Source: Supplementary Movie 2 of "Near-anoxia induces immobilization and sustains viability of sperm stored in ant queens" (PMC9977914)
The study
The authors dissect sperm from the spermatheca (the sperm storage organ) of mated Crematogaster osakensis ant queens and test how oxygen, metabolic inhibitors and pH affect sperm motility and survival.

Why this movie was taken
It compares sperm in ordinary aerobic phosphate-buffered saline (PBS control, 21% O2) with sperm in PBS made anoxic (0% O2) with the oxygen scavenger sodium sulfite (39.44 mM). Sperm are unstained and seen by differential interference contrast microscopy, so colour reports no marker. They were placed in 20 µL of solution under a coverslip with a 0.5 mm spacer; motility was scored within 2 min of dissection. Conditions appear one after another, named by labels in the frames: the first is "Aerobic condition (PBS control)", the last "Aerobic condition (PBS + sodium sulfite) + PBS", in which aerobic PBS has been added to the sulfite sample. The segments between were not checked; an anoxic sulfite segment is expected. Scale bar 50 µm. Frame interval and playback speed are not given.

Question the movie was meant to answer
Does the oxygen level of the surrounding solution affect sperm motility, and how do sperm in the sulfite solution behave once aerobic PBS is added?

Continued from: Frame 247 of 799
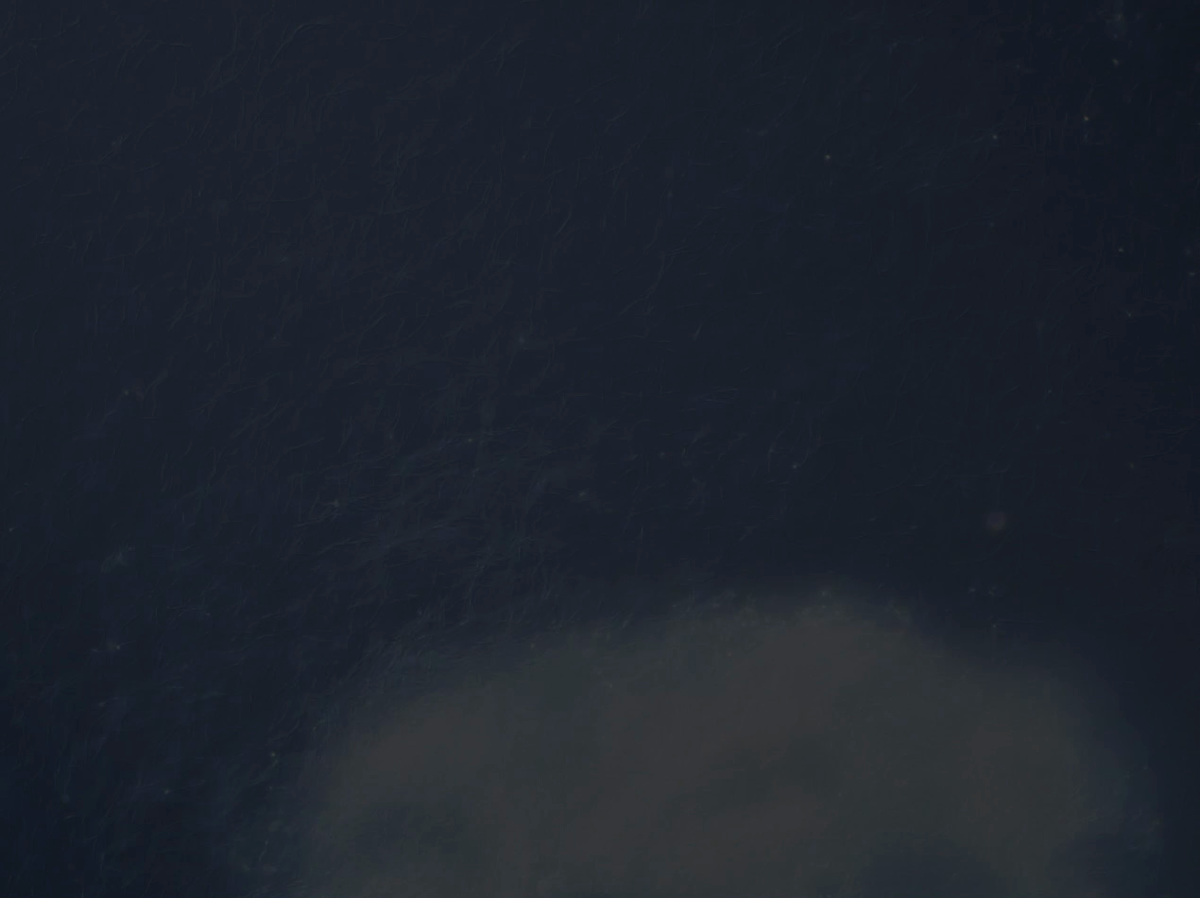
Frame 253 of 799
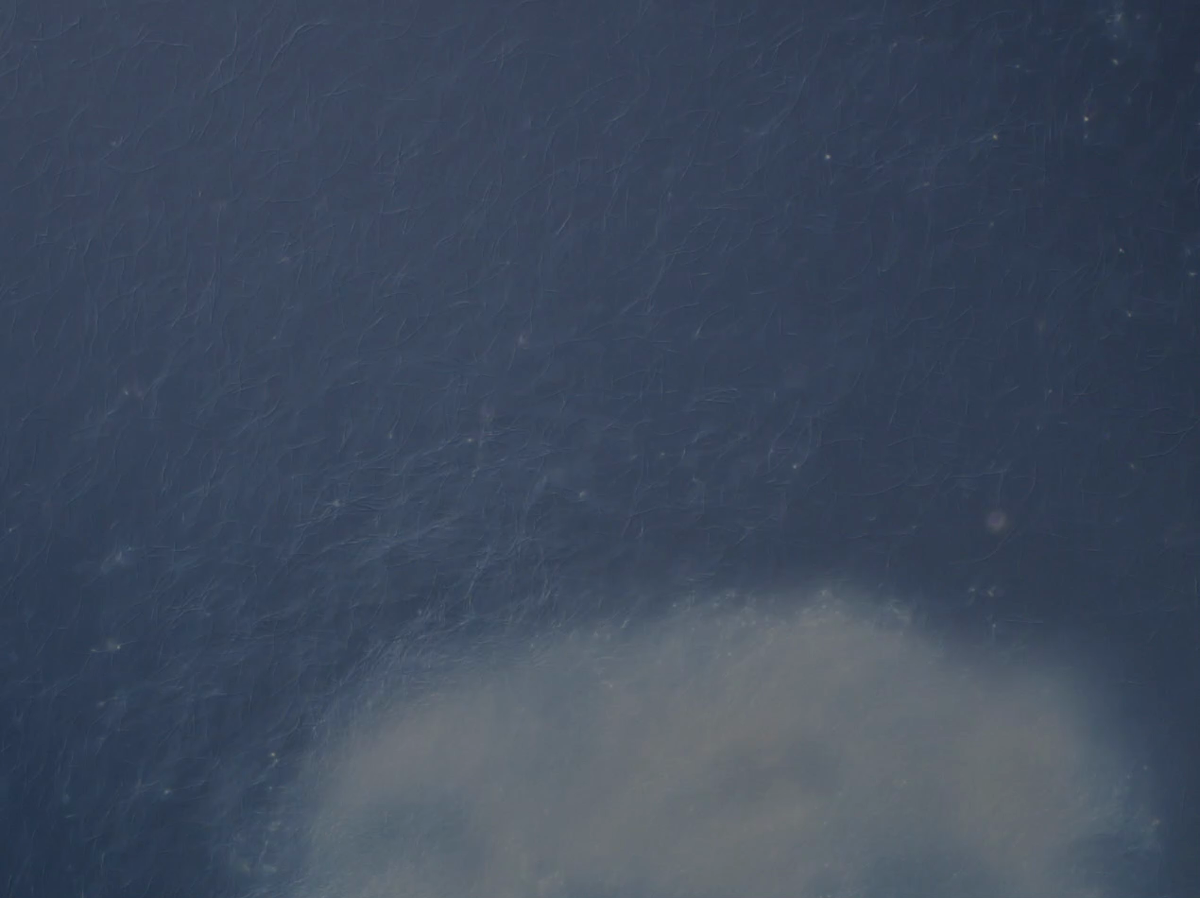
The sperm again hold their positions. Bright points in the open saline, a rounded body and the fringe of the mass all stay put, and the extra tails that appear are only being revealed as the clip brightens. Free sperm prove to be abundant well away from the mass, most gently curved and some crossing or bundled beside it, with no sign of a current sweeping them along.

That makes this a good setting for judging dynein activity, because a bend travelling along a separate tail would not be confused with drift or crowding. None can be followed yet. In the aerobic sample some free tails changed their curve visibly over a similarly short stretch, so the lack of change in so many tails here already leans toward quiescence. It covers only part of an aerobic beat, however, so it does not show that ATP has run low. The condition remains unlabelled, and sulfite is still only the probable treatment.

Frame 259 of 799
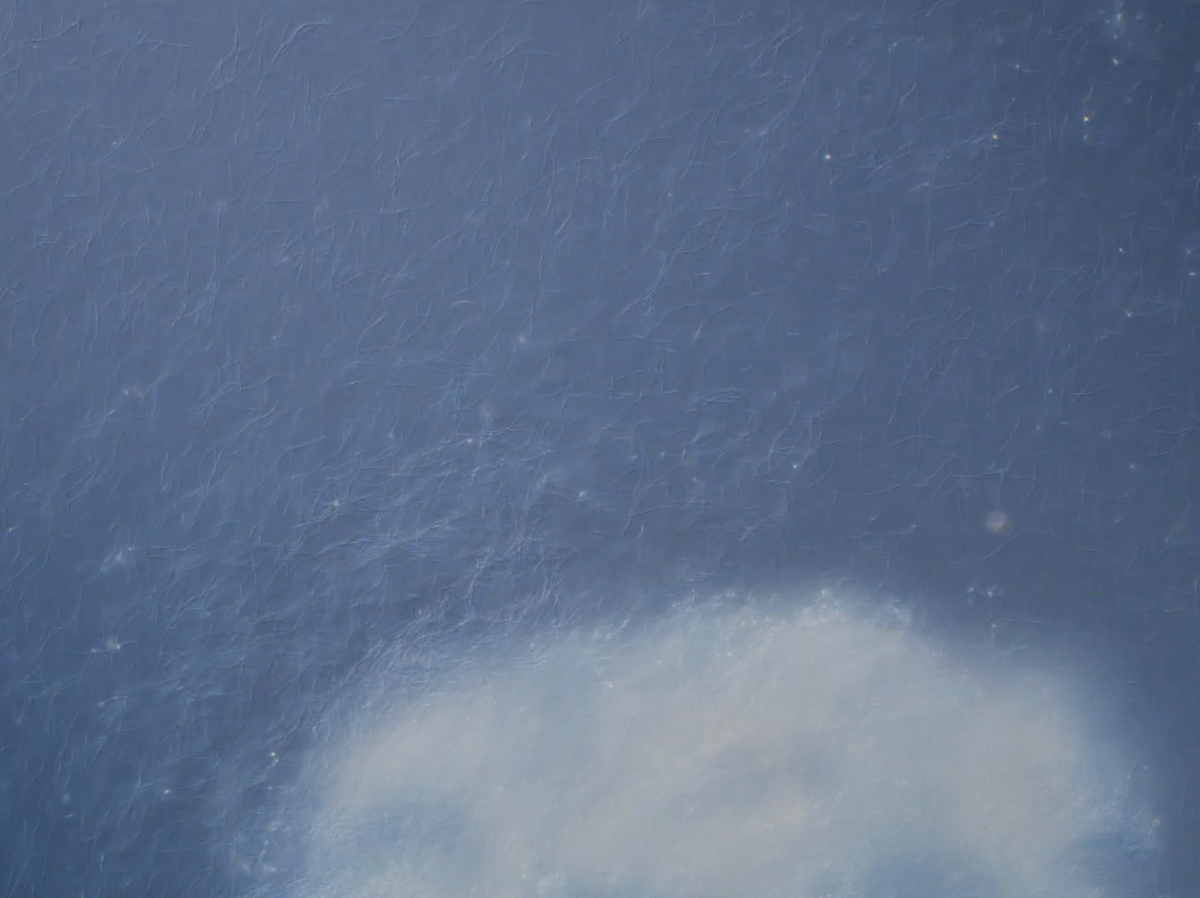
Several of the free sperm now look still along their tails as well as in place. Beside the mass, a forked-looking pair of crossed tails and several neighbouring curved flagella keep the same bends throughout the interval while the clip brightens, and bright points at the fringe of the mass do not shift. An actively beating flagellum should change shape as dynein moves a bend along it, so fixed curves are the first hint that these cells are quiescent. Curvature alone does not show activity, because an axoneme that has stopped can stay bent.

The hint is weak: the interval may be shorter than one slow beat, and many finer tails are still too faint to follow. If this is the sulfite sample, loss of respiratory ATP is one possible cause, but sperm resting or already dead would look the same. Only recovery of bending in aerobic PBS would argue against death, and the condition is still unlabelled.

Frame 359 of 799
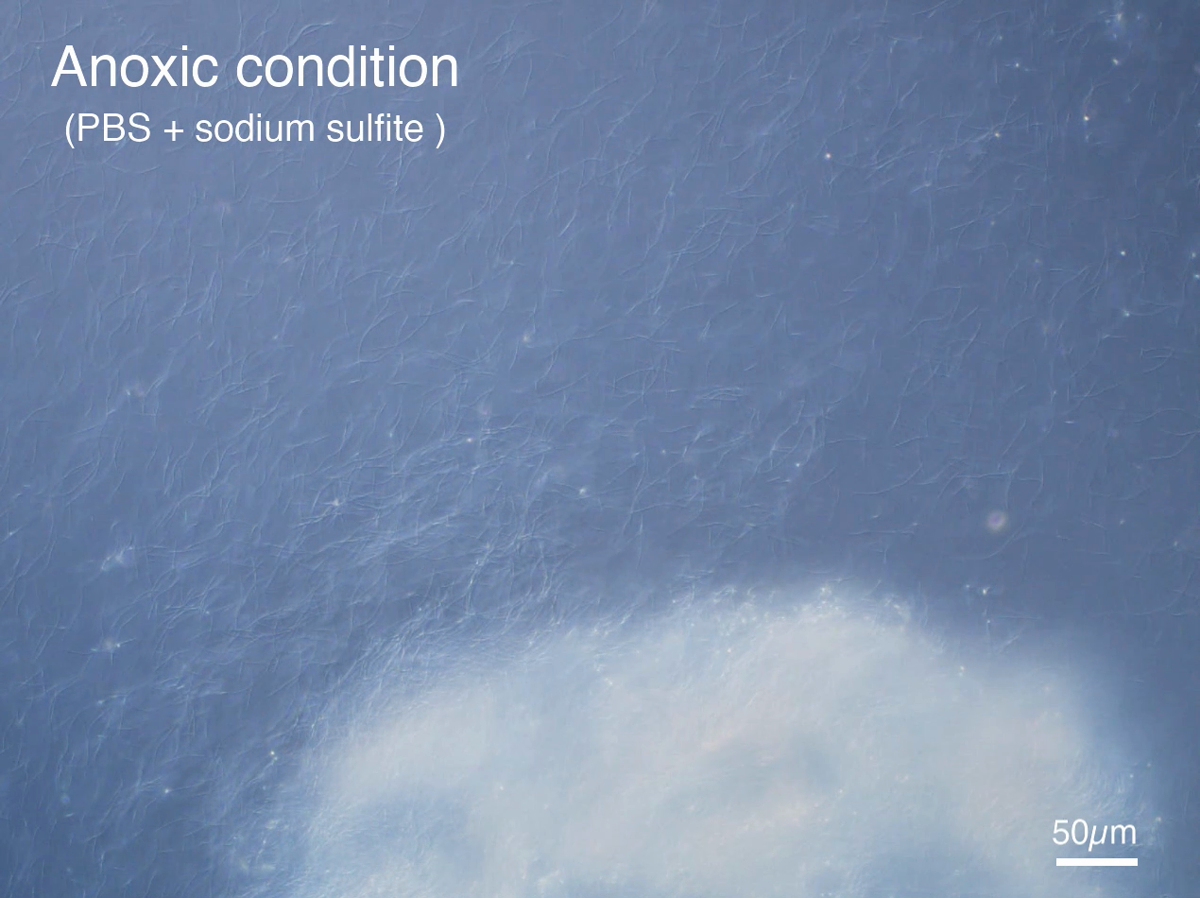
The label now confirms that these sperm are in sulfite, and without oxygen they are quiescent. Many free tails beside the mass keep recognisable bends and crossings, and most cells shift by only a micrometre or two. This interval is long enough for about three of the bending cycles seen in the aerobic tail, yet no tail repeats such a cycle, no bend travels along a flagellum, and the fringe of the mass does not flicker as the aerobic margin did. Small changes in some fine tails and points fit slow drift or tilting. This turns the earlier hint into a strong contrast with the aerobic sample.

Probably, respiration has stopped and, in sugar-free saline, glycolysis cannot supply enough ATP for dynein to drive bending. Dynein starved of ATP can lock microtubules together, which could hold the curves. The sperm could instead be inhibited by sulfite, its pH or osmolality, or be dead. The weak current here cannot explain the stillness, because aerobic tails kept bending as their own current died away.

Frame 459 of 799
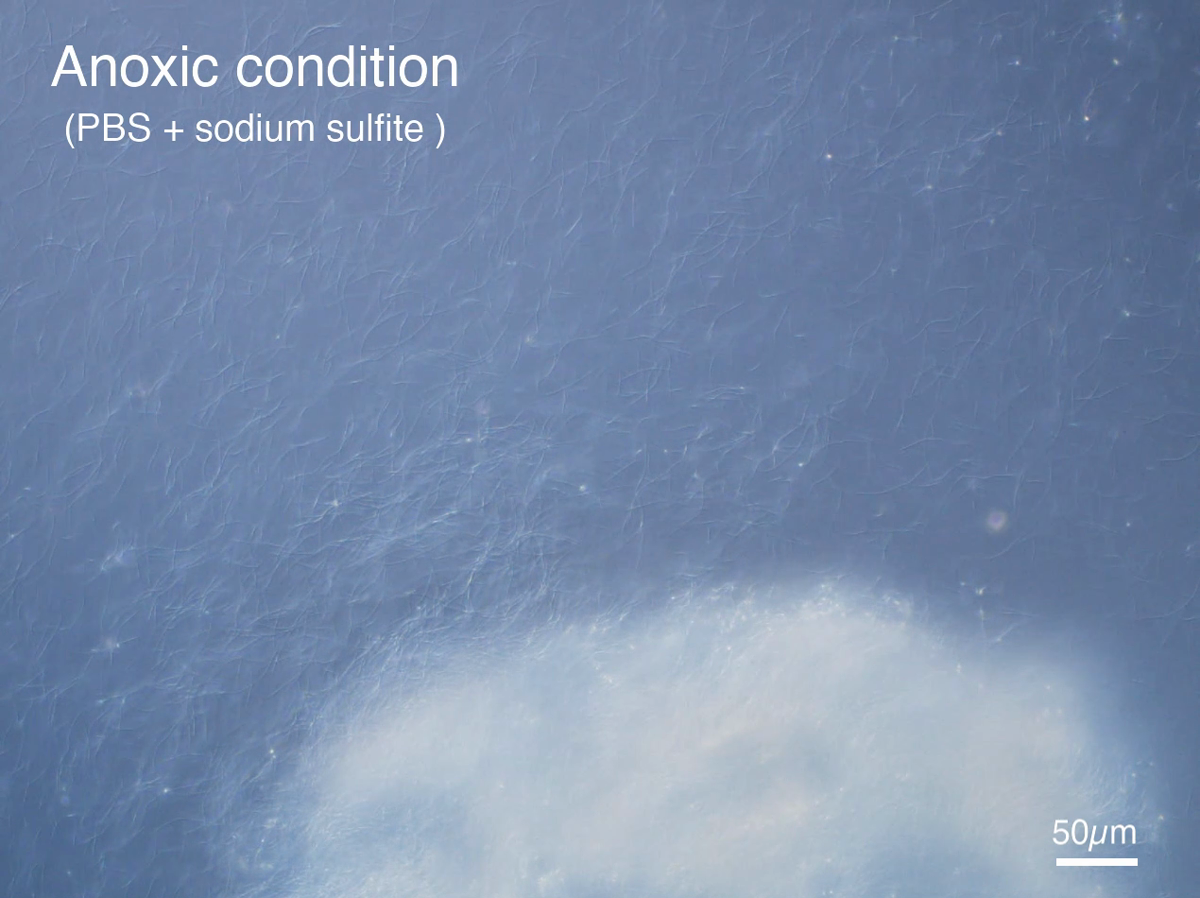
The sperm stay quiescent without oxygen, with no gradual loss of motion and no delayed start. Free tails above the mass keep the same bends and crossings, and the rounded body beside them holds its place. A few bright points at the fringe of the mass or in the open saline shift by a few micrometres or fade from view, which fits slow drift or tilting out of focus; no travelling bend accompanies them.

Because the sperm were already still when this clip became readable, it does not show them stopping. ATP may have fallen quickly after sulfite removed oxygen, or these cells may never have started beating. The second is plausible if the spermatheca itself holds sperm inactive at low oxygen, so that aerated saline would normally switch respiration and dynein on. The tails show no obvious coiling or breakup, which is compatible with survival but does not prove it.

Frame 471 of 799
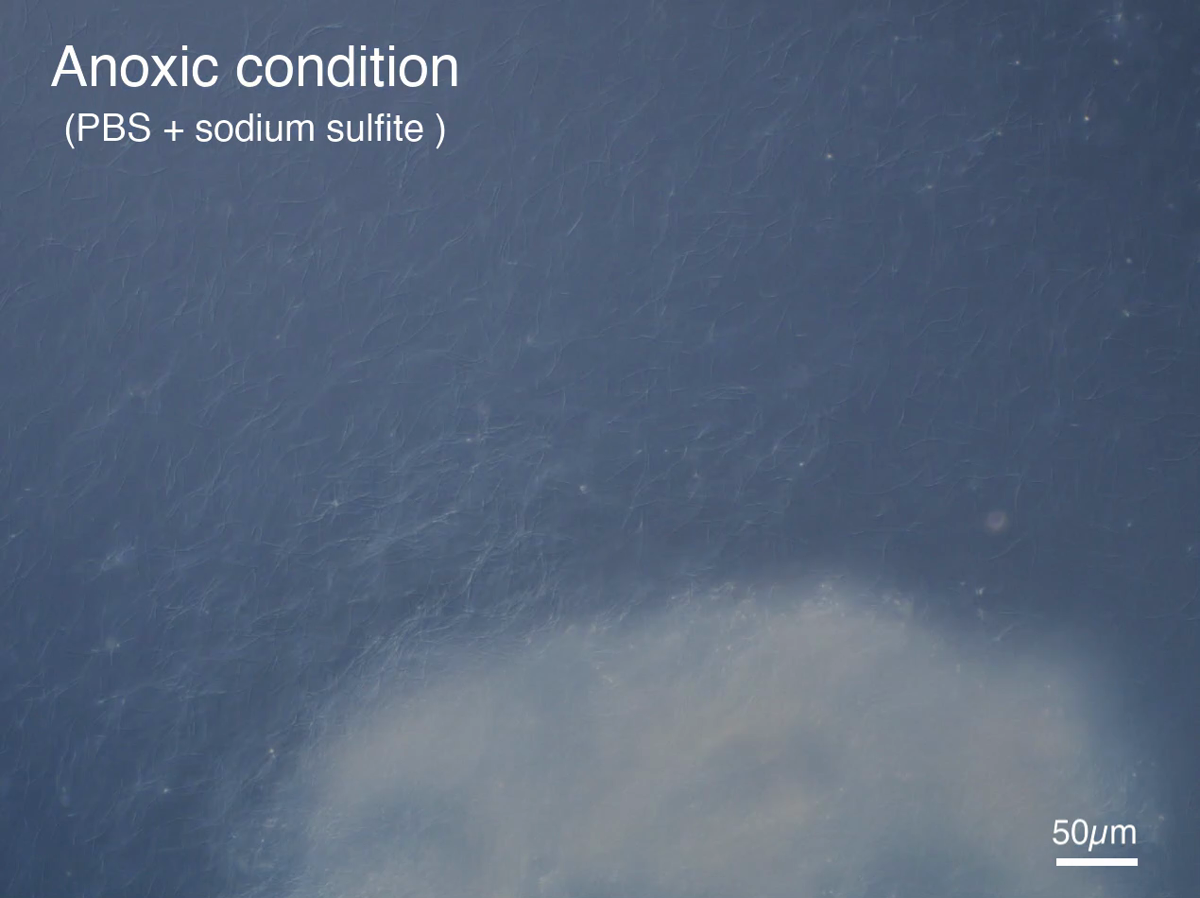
The sperm remain quiescent to the end of the anoxic segment. At much closer sampling than before, separate tails above the mass keep the same bends and crossings from one moment to the next, and the bright points along its fringe hold their places. This weakens the possibility that flagella were beating between the widely spaced views and happened to return to similar shapes, although very small or very slow bending could still escape notice. The late loss of fine tails is the clip fading out, not sperm dispersing or breaking down.

The sulfite sample therefore leaves a record of sustained stillness, but not its cause. Respiratory ATP shortage remains probable; a direct effect of sulfite, or death, remains possible. Resumed bending after aerobic PBS is added would rule out death for the cells that recover, but it would also dilute the sulfite, so oxygen's own contribution would still need separate controls.

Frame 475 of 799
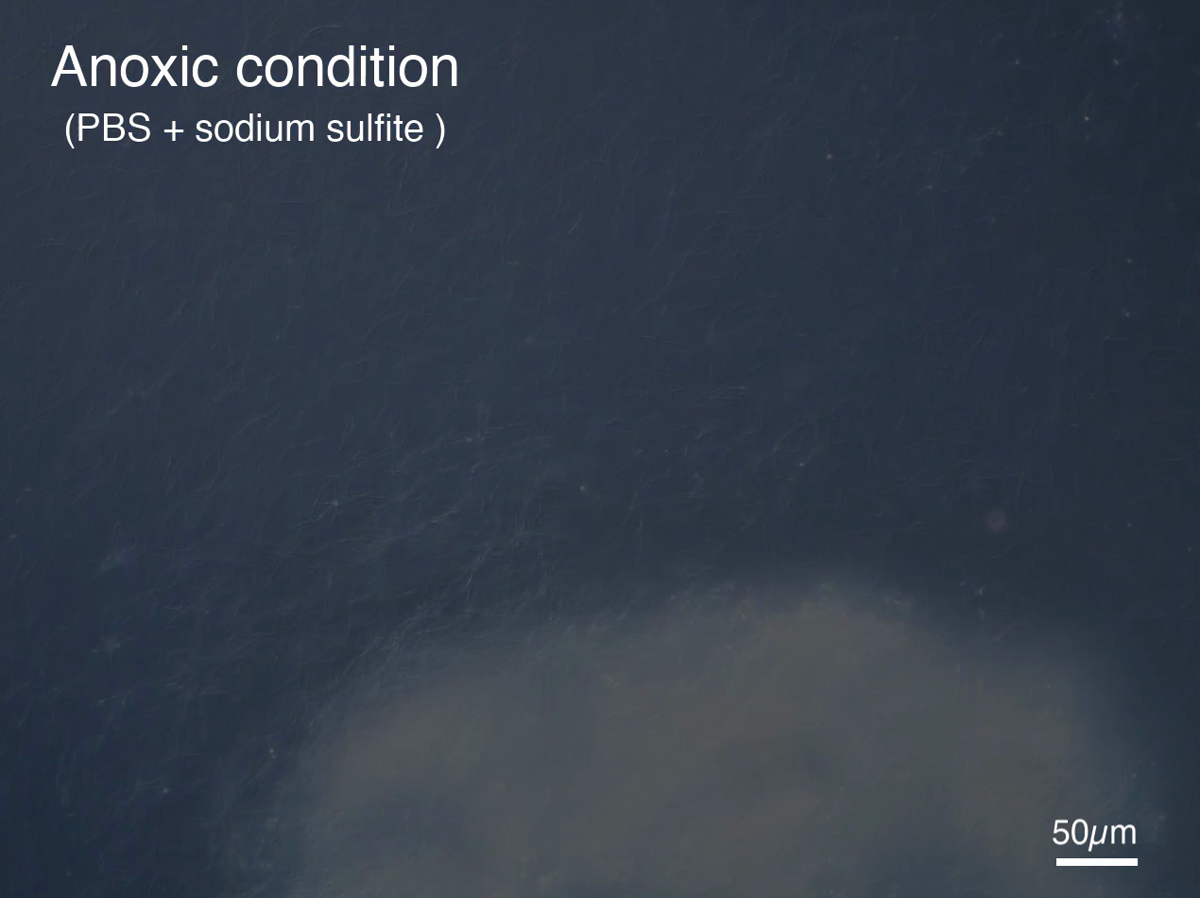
The sperm did not visibly change over these last anoxic frames. Crossed tails beside the mass, bright points along its fringe and the rounded body all keep their places while the clip fades, so the dimming says nothing about survival, and the record of quiescence simply ends here.

The coming test is chemically demanding. Air-saturated saline holds only about 0.25 mM oxygen, whereas 39 mM sulfite could in principle consume many times that amount. Added aerobic PBS may therefore restore oxygen only where it dilutes the sulfite strongly or arrives faster than the remaining sulfite removes it. If lost respiration is what stilled these cells, any recovery could be patchy or brief, and a failure to recover would not prove death. Adding fluid will also stir free sperm, so recovery should be judged by bends travelling along tails, not by displacement.

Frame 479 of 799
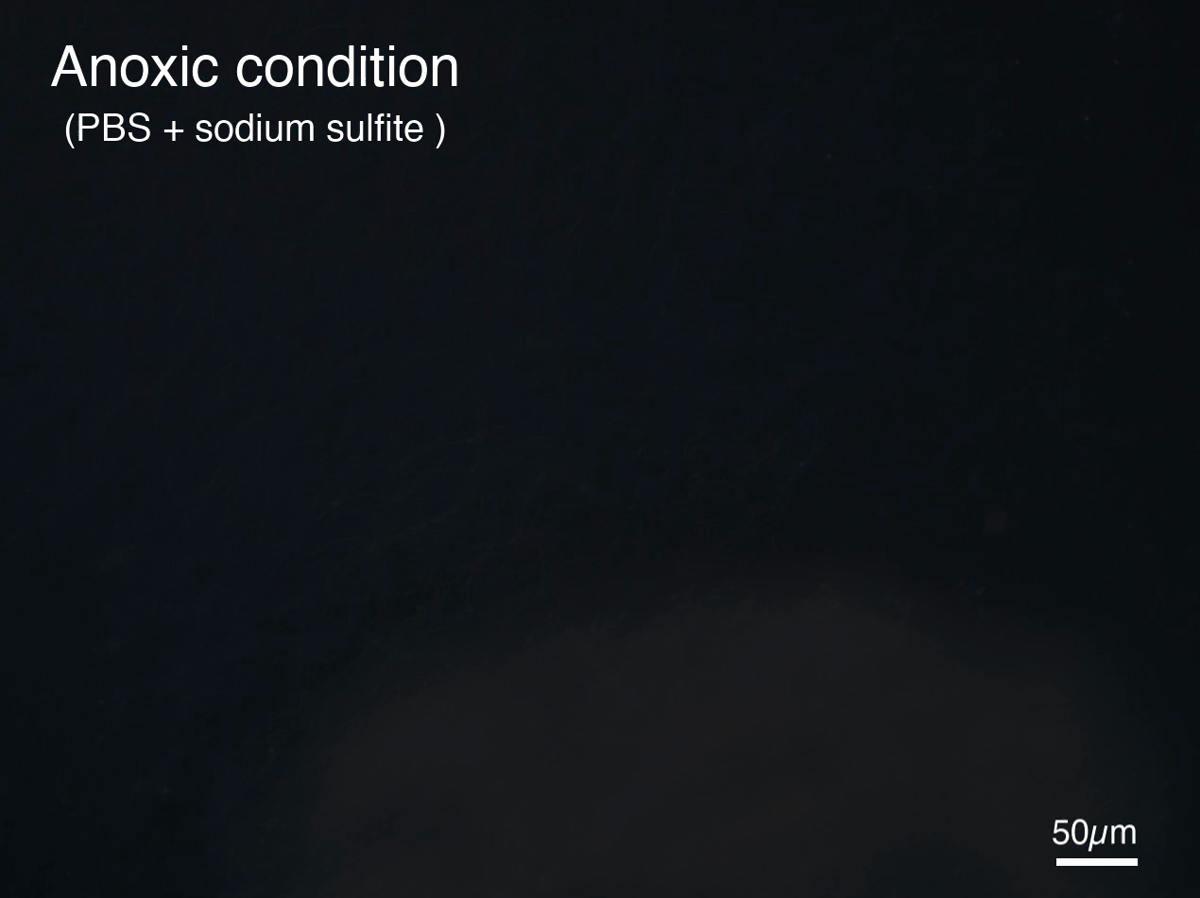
The sperm show no detectable change before the anoxic clip fades almost to black. The mass keeps its outline for as long as it can be made out, and the crossed tails and fringe points beside it sink below visibility without shifting. The anoxic record effectively ends here, with the cells quiescent for as long as their tails could be followed.

If low oxygen is what holds them still, the same state could suit long storage inside the queen: idle dynein spends little ATP, and slow respiration makes fewer of the reactive oxygen species that damage sperm DNA and membranes. That benefit is a guess this movie cannot test, and it depends on the stillness being reversible. The next segment bears on that. If the same mass and neighbouring tails reappear, individual cells can be compared before and after aerobic PBS; a different field would allow only a comparison between groups.

